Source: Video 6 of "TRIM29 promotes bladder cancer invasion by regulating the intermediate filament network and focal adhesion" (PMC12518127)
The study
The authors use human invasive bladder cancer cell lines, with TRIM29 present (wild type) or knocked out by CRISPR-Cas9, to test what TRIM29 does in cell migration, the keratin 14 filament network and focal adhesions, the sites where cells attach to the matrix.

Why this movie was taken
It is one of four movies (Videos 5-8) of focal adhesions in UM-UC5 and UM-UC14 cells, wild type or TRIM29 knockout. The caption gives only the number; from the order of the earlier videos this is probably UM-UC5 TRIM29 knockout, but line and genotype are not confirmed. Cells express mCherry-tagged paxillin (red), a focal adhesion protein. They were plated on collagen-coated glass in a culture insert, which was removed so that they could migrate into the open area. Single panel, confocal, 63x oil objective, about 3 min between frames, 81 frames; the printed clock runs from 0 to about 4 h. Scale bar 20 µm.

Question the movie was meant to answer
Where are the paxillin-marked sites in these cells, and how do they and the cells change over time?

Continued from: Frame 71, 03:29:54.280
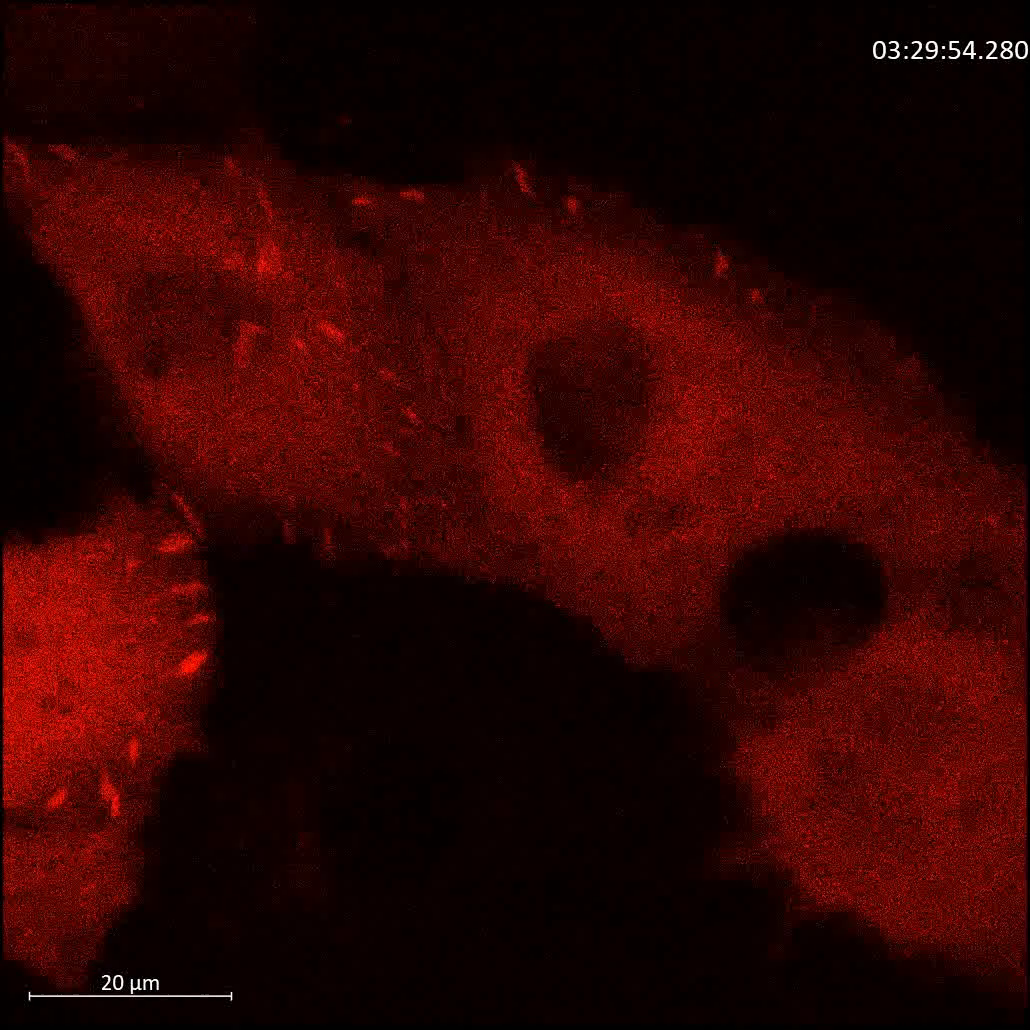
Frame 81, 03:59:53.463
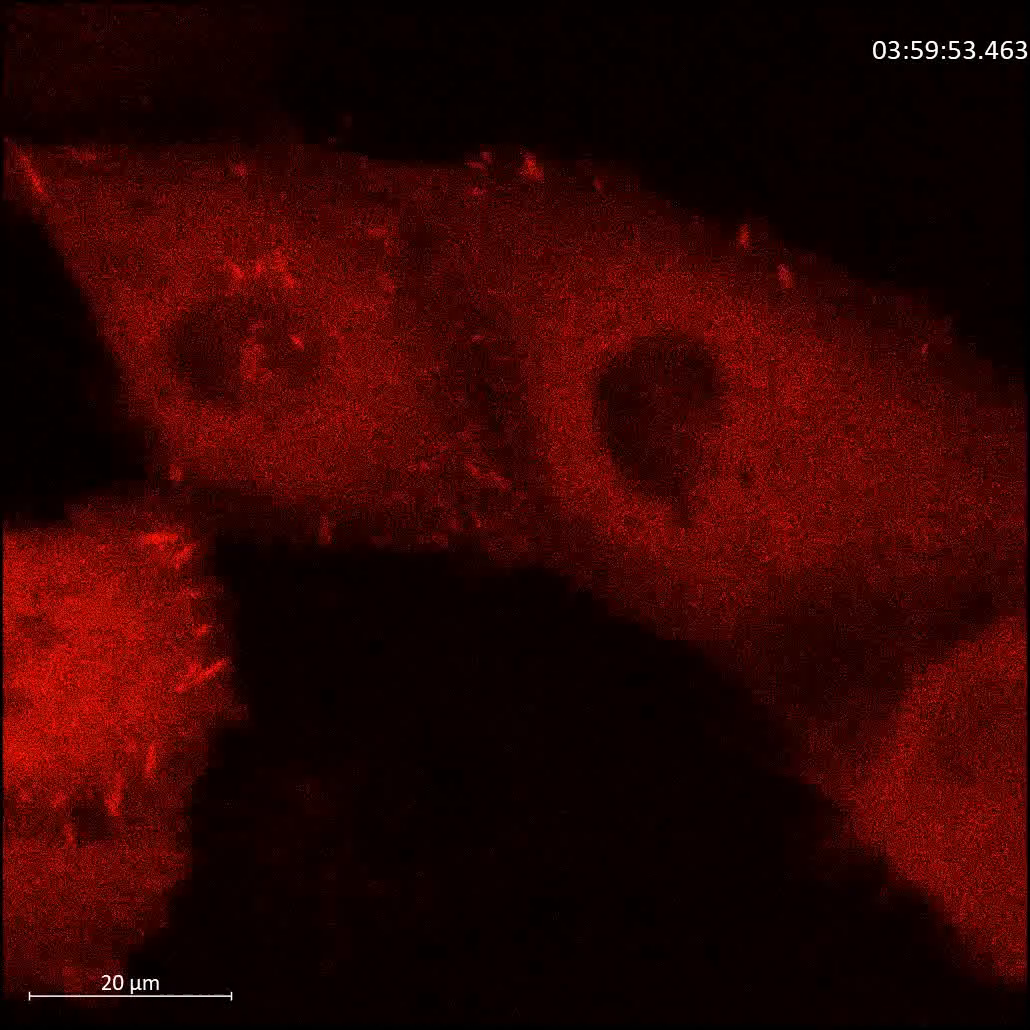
The cells close their round opening with thin cytoplasm even as their bodies move apart. The opening first widens to nearly 20 µm by about 03:42, with a faint paxillin-containing layer on the lower smooth neighbour's side that covers only part of it. From about 03:45 the central cell's edge then spreads inward by about 6 µm in 9 minutes, the thin layer ahead of it becomes continuous, and no open dark area remains by about 03:57. This favours lamellae crawling into a gap, mainly from the central cell, over collapse of a fluid pocket, though where the two cells' sheets meet cannot be seen. The neighbour's thick body withdraws by about 10 µm, leaving this dim sheet as a bridge.

The central cell's nucleus advances about 7 µm and its corner-side margin a similar distance. One upper-margin adhesion stays within about 1.5 µm throughout, while a site nearer the corner lasts at least 15 minutes before new ones replace it further forward.

The left neighbour's nucleus glides over nearly stationary paxillin sites, probably adhesions beneath it holding the matrix as the body passes. A streak lengthens at its upper rear corner as the rear retracts, consistent with tension. The trailing cell advances up to 5 µm, again led by outward-pointing adhesions.

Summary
These cells migrate by renewing their grip on collagen: paxillin-marked adhesions assemble near advancing margins, some align or lengthen, probably under actomyosin pull, and rear sites release or slide so that the body can follow. At the start, the central cell held on through small marginal spots, a corner cluster and two tail patches. By 1 h most of the first front row had gone and new sites lay further forward. Its last visible rear adhesion disappeared by about 1:42, its rear collapsed inward, and its margin spread forward until the end. Its nucleus moved about 38 µm in 4 h, roughly 5 µm in the first hour and 10-14 µm in each later one. The left neighbour followed; its tail streak slid forward before vanishing by about 2:42, and a later rear-margin streak was gone by about 3:20. The trailing cell spread into the rear gap behind outward-pointing adhesions. The lower smooth neighbour rounded near 3 h, re-flattened and moved away, leaving an opening that thin cytoplasm, advancing mainly from the central cell, closed by about 3:57.

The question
The movie answers the question partly. Paxillin sites lie mainly near free margins, at corners, along some cell borders and in rear tails (0 and 1 h), with a few beneath the left neighbour's nucleus at 4 h; the rest of the visible paxillin is diffuse and cytoplasmic. Front sites are replaced as edges advance (1, 2 and 3 h). Holds range from under 20 minutes at the corner to about an hour for a border adhesion that barely moved, within the 20-90 minutes reported for other cells apart from the shortest (PMC6639384). Tail sites fade or slide. Three-minute sampling, field-wide brightness changes and a single focal plane limit lifetimes and may hide sites in the smooth neighbours. The movie cannot show what TRIM29 does, because genotype is unconfirmed and no matched comparison is present.

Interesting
The central cell's nucleus moved faster after the first hour, while its rear was being released. Rear attachment may limit its speed, but the rise began before the last rear site went, and the margin near the smooth neighbours was already advancing from about 50 min, so confidence is low. Tracking many cells, and cutting tail adhesions by laser, would test this.

The smooth neighbours moved and changed shape with almost no visible paxillin adhesions, apart from a strand with a brighter tip trailing from the lower one near 3 h. They may use very small adhesions, be pulled by neighbours, or have their adhesions outside this plane. The lack of visible sites is clear, its cause is not. TIRF imaging or z-stacks, with traction force microscopy, would separate these.

Cell borders repeatedly opened and closed, and a border adhesion strengthened where one cleft was opening. Contacts may be weak yet resealable by lamellae. Reversible separation is well supported; weak junctions are a guess. E-cadherin and membrane markers would show whether junctions re-form and where the sealing sheets meet, and Arp2/3 inhibition would test whether closure needs lamellipodia.

